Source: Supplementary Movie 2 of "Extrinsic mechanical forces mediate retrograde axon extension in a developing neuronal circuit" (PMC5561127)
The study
The authors use quantitative live imaging, drugs, cell transplantation and laser ablation in zebrafish embryos to ask how the two olfactory placodes, groups of sensory neurons on either side of the front of the brain, take shape, and how their first axons form.

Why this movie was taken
It is part of the basic description of the untreated process. The embryo is a stable ngn1:gfp transgenic; GFP (green) marks early-born placode neurons and also some cells of the adjacent brain. Single panel, dorsal (XY) view of the head, maximum projection of a 92 µm confocal stack, from the 12-somite to the 24-somite stage, imaged at about 22 °C. One frame every 10 min; the printed clock runs from 0 to 490 min. Labels on the first frame name the brain and the olfactory placodes. On the last frame the dotted line is the brain surface and asterisks mark GFP expression in the brain. Scale bar 50 µm.

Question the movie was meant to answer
How, if at all, do the shape, size and position of the GFP-positive placode cell groups change over this period, relative to the brain?

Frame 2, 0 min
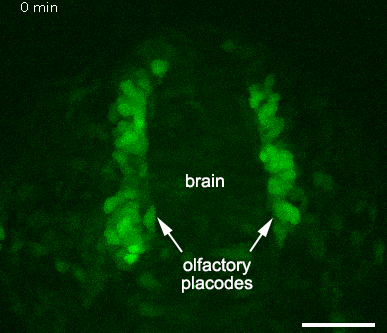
The olfactory placodes are paired groups of neurons and precursors that form from ectoderm bordering the anterior neural plate, and here they lie between the brain and the overlying skin. In other work, the proneural factor Neurogenin1 commits early-born cells to a neuronal fate, and these neurons send the first axons into the forebrain, laying a path for later olfactory axons. GFP driven by ngn1 marks those neurons, while most of the brain and neighbouring ectoderm stay dim. The movie asks how each population changes shape and position beside a brain that is itself developing. Cells could migrate actively, exchange neighbours, or be carried by surrounding tissue, and tissue-level outlines alone will not separate these.

At the 12-somite stage, neurogenesis has begun but the placodes are not yet compact. Each forms a strip along the brain's flank, roughly 115–130 µm long and only 20–30 µm wide, with about 80 µm of brain between them. The cells are mostly rounded, with dimmer gaps along the strips and a bright cell near one strip's probable anterior end. A spindle-shaped cell sits on the brain-facing side of the same placode, perhaps moving or squeezed. No axons are discernible, though thin processes could escape detection in this projection.

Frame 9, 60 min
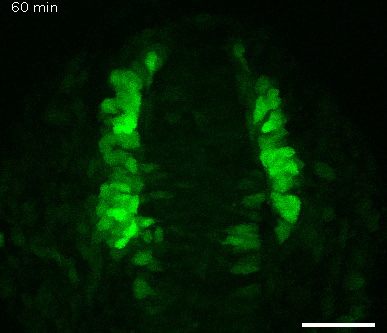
The placodes already begin to compress along the head axis inside nearly unchanged outlines, while neighbouring brain cells begin to report neurogenesis. In the longer placode, rear cells move forward by about 10 µm and front cells by only about 2 µm, so two recognisable cells near its ends draw from about 90 to 83 µm apart; the other placode shows less of this. Overall spans stay near 115–125 µm, with little change in the brain width between them. Posterior brain cells move forward still more, by 11–14 µm, so rear placode cells may be carried along with the brain, but drift of the whole head would not leave the front cells behind.

GFP strengthens and fills in the dim middle stretch of one strip, probably because more cells accumulate reporter. The spindle-shaped cell rounds up by 20 min and abuts the main group by 40 min, consistent with local joining, although overlap in the projection could mimic contact.

In the posterior part of the brain seen here, most GFP-positive cells stretch from side to side, as expected of neuroepithelial cells spanning the wall. One rounded cell moves outward toward the placode, probably a newborn neuron leaving the ventricular side. Near each placode's anterior end, an isolated cell now extends a thin process back toward the placode: an early neurite or a leading process.

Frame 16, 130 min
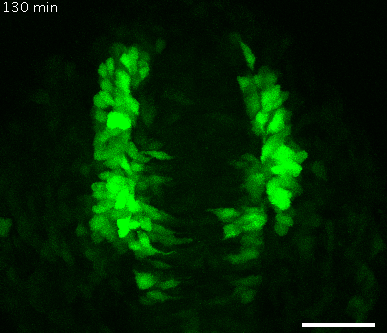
The placodes go on converging from the rear while they recruit cells at their anterior ends, and the two effects hide each other in the outlines. Rear cells move forward by roughly 6–10 µm on both sides while front cells stay within about 1–2 µm, so recognisable cells near the two ends draw from about 83 to 75 µm apart in the longer placode and from about 79 to 71 µm in the other. Yet the longer placode now spans about 135 µm and the other about 115 µm.

The extra length comes from the front. Beside the longer placode, the isolated cell and the main group become continuous by about 100 min, as GFP-positive cells fill the gap between them. Its counterpart brightens into a spindle pointing at the other placode but stays mostly separate, while dim cells on that placode's brain-facing edge gain GFP. Reporter switch-on and cell movement probably both contribute.

Brain neurogenesis advances quickly: more GFP-positive cells appear, many tapering toward the midline, as expected of neuroepithelial cells keeping apical attachments. The posterior brain cells also move forward by another 8–9 µm, so rear placode cells could be moving themselves or be carried with this tissue. Their proximity to the placode's posterior end blurs its border in projection. I see no clear axon bundle.

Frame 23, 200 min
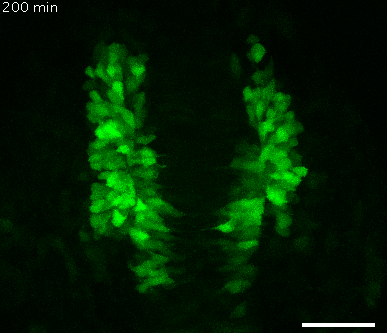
Placode cells now converge from both ends, although the outlines scarcely show it. From about 150 min front cells turn and move backward, by about 6 µm on both sides, while rear cells move a few micrometres forward in the longer placode and stay in place in the other. Recognisable cells near the two ends draw from about 75 to 61 µm apart in the longer placode and from about 71 to 62 µm in the other. The spans remain about 133 and 112 µm, probably because cells farther out at the front keep gaining GFP. Brain cells beside the rear still drift forward by about 7 µm, opposite to the front placode cells, so whole-head drift cannot explain both. The longer placode also broadens outward by a few micrometres.

The isolated anterior cell rounds up and barely approaches its placode; dim cells filling the gap suggest local recruitment or reporter onset.

In the brain wall beside the longer placode, one GFP-positive cell tapers toward the midline, drifts slightly inward, then shifts its cell body about 10 µm outward after 150 min. This suggests a newborn neuron moving basally on an apical attachment, though interkinetic nuclear movement is possible. A dim rounded cell appears near the midline at 180–190 min, perhaps a progenitor in mitosis, but I see no division. Dimming across the whole field after 160 min is more likely an acquisition change than GFP loss.

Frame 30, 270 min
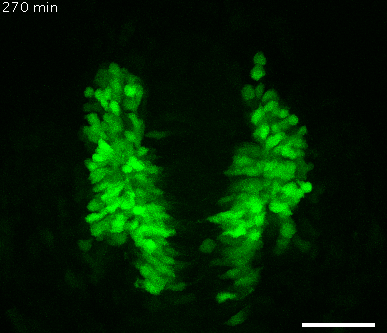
The placodes now visibly shorten along the head axis, as their anterior cells slide backward faster than before. The longer placode's anterior tip retreats steadily by about 14 µm (roughly 0.2 µm/min), while cells near its posterior end, which had been moving forward, now shift only about 5 µm backward, shortening it from roughly 131 to 121 µm. The other placode shows the same gradient: its isolated anterior cells move about 14 µm and a bright lateral cell about 11 µm, but posterior cells about 5 µm. Dim cells appearing behind it keep its outline near 112 µm. Posterior brain cells also move a few micrometres backward, so whole-head drift explains part of the motion but not the gradient. Active migration and pushing by neighbours remain possible.

In the brain, a bright cell beside the longer placode moves about 10 µm outward, probably a newborn neuron translocating basally. GFP expression intensifies and extends forward, with a new elongated cell visible by 240 min, further obscuring the placode–brain border in projection. No axon bundle is evident.

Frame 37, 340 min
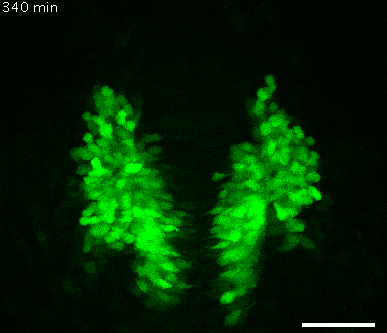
Compaction of the placodes is now clear on both sides, and it comes from cells sliding relative to the brain rather than from whole-head drift. The anterior tips retreat a further 15 µm or so, steadily at about 0.2 µm/min, while posterior placode cells move only a few micrometres and the most posterior brain cells barely shift. In the longer placode, a bright cell moves back about 11 µm while a bright, probably neural, cell nearby moves about 3 µm. This placode shortens to roughly 113 µm.

The other placode's isolated anterior cells close up into a chain touching the main group, giving a total span of about 119 µm, down from 136 µm. Both placodes bulge outward by about 4–9 µm, so their cells converge along the head axis while the middle broadens. Active migration and passive displacement remain possible.

The brain columns brighten, probably as neurons accumulate, and beside the shorter placode a cleft now better separates brain from placode posteriorly. I still cannot distinguish an axon bundle.

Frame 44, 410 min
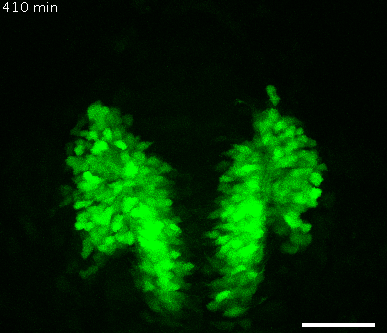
Both placodes continue to compact along the head axis as their anterior cells slide backward past the brain. In the longer placode, the tip retreats about 11 µm and a bright lateral cell moves back about 10 µm, while the bright, probably neural, cell nearby shifts only 1–2 µm. Its span falls to roughly 107 µm. In the other placode, the rear cells of the anterior chain merge into the main group by about 380 min. The two leading cells lag, moving only about 6 µm, so its span is still near 115 µm. Outer edges bulge a further 3–4 µm, and each placode now has a diffuse middle flanked by brighter cells, perhaps deeper cells or tangled neurites.

The brain columns fill in anteriorly as more elongated cells become GFP-positive, consistent with continuing neurogenesis. From about 390 min, a faint, thin process appears just medial to the anterior end of the chain-bearing placode. It could be a neurite or a dim cell's protrusion, and cannot be called an olfactory axon.

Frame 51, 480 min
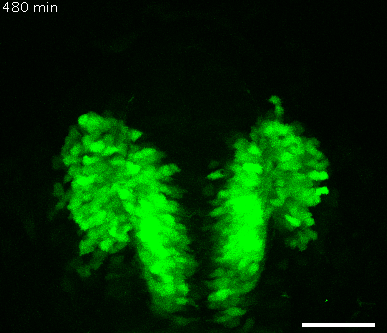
Both placodes keep rounding up, with the shortening now concentrated at their anterior ends. The longer placode's tip retreats about 8 µm while its rear edge barely moves, so its span falls to roughly 96 µm. The chain-bearing placode shortens from about 115 to 105 µm as its leading cells and main front both move back about 7 µm. Its bright lateral cells, however, shift 3–4 µm outward and no longer go backward, and posterior cells stay almost still. Front cells thus converge on a nearly stationary rear while the flank moves outward, though what drives either movement remains unknown.

The faint process noted earlier draws back by 420 min, but by 430 min a thin neurite extends from the same border, about 19 µm forward along the brain surface, and by 440 min about 35 µm. That speed, over 1 µm/min, fits a growing axon or a process newly brought into view. By 450 min fragments of it reach still closer to the midline, but by 480 min only the part near the placode is discernible. A counterpart on the other side, with a swollen, growth-cone-like tip, reaches about 20 µm by 460 min and then gains no length. These could be early placodal axons or neurites of brain or other sensory neurons; I cannot trace them to a cell body.

The brain columns brighten further, probably through continued neuron production and GFP accumulation.

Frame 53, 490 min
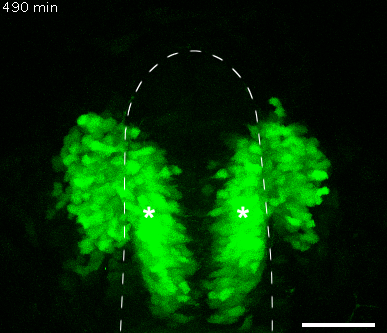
The placodes barely change in these last 10 min: their spans stay near 96 and 104 µm, so compaction is slow at this scale. The brain outline confirms that the brightest columns, marked by asterisks, are brain neurons, and that the placodes lie outside them.

Over the whole movie, each placode turned from a thin strip into a rounded cluster about 43 µm wide. Rear cells moved forward during roughly the first two to three hours, and front cells then slid backward along the brain from about 150 min, shrinking the outlines from peak spans of about 135 µm. The clusters did not close in on the midline; their cells shifted outward instead. Convergence with outward movement fits a mix of active migration and passive displacement, which this movie cannot separate.

Beside the longer placode, the thin process still runs about 15 µm forward from the placode–brain border along the brain surface, without further advance. That position fits an early placodal axon, but its cell body remains hidden. A midline-side brain cell draws in its tapered end and shifts outward about 4 µm, perhaps a newborn neuron moving basally.

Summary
The olfactory placodes are groups of early neurons, marked by ngn1-driven GFP, that assemble outside the brain while neurogenesis proceeds within its walls. At 0 min each forms a thin strip beside the largely GFP-negative brain. Cells converge from both ends, but not at the same time. During roughly the first two to three hours, rear cells move forward, by about 20 µm in the longer placode and about 7–10 µm in the other, while front cells barely shift. From about 150 min front cells turn backward, reaching 0.2 µm/min. Until about 200 min this convergence is hidden in the outlines, because GFP-positive cells are added at the front through reporter onset, arrival of neighbours or both. Placode cells also shift outward, by a few micrometres per hour later on. By 490 min the strips have become compact clusters, with spans reduced from peaks near 135 µm to about 96 and 104 µm.

Meanwhile the brain switches on GFP from the first hour, first posteriorly and then farther forward, and its posterior cells move forward by about 30 µm before 200 min. Its elongated cells taper toward the midline, and some cell bodies shift outward, as expected of newborn neurons moving basally. From about 430 min, fine neurites lengthen near the anterior brain surface. In other work, placode cells from both ends converge on the centre and cell bodies then move laterally with their axons attached to the brain, while ngn1:gfp brain cells move forward [PMC11666240]. The movements here fit that description, but the movie does not report forces; active migration, pushing and pulling by other tissues are all possible.

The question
Each placode shortens along the head axis, broadens to about 43 µm and rounds up, while staying outside the brain. The clusters do not approach the midline; their outer edges end farther apart (from about 134 to 183 µm). Frames 0, 130, 270, 410 and 490 min show the strip-to-cluster change, with backward sliding relative to brain cells clearest from 270 to 410 min. In the longer placode, two recognisable cells near its ends draw from about 90 to 61 µm apart between 0 and 200 min, before the outline shortens.

The movie answers clearly for shape, and partly for size and position. GFP onset and projected brain cells blur borders, depth and volume are not shown, and the brain outline appears only at the end. Early forward movement of rear placode cells runs alongside forward movement of the brain, so being carried along and moving actively are not separated.

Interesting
First, a few anterior cells beside one placode close into a chain, but its leading cells lag (270–490 min). They might be late joiners, or cells with weaker contacts or less traction. The lag is clear, its cause unknown. Tracking membrane-labelled cells in several embryos, and transplanting cells with impaired motility or adhesion, would test this.

Second, brain GFP spreads forward as some cells shift outward, suggesting neurogenesis coupled to basal translocation. Because the GFP-positive brain cells themselves move forward, early spread is partly cell displacement rather than a wave of new expression; later filling-in continues after that movement stops. A rounded cell near the midline (270 min) could be a dividing progenitor. A nuclear marker with HuC and phospho-histone H3 staining would separate neurons from dividing cells.

Third, the late neurites run along the brain surface from the placode–brain border. One lengthens from about 19 to 35 µm between 430 and 440 min, and its far part is lost from view by 480 min, through retraction, dimming or a change in depth. They could be early placodal axons, but a brain or other sensory origin is equally open. Mosaic membrane labelling, or photoconversion of single placode cells, would reveal their cell bodies; ablating such a cell would confirm the link.

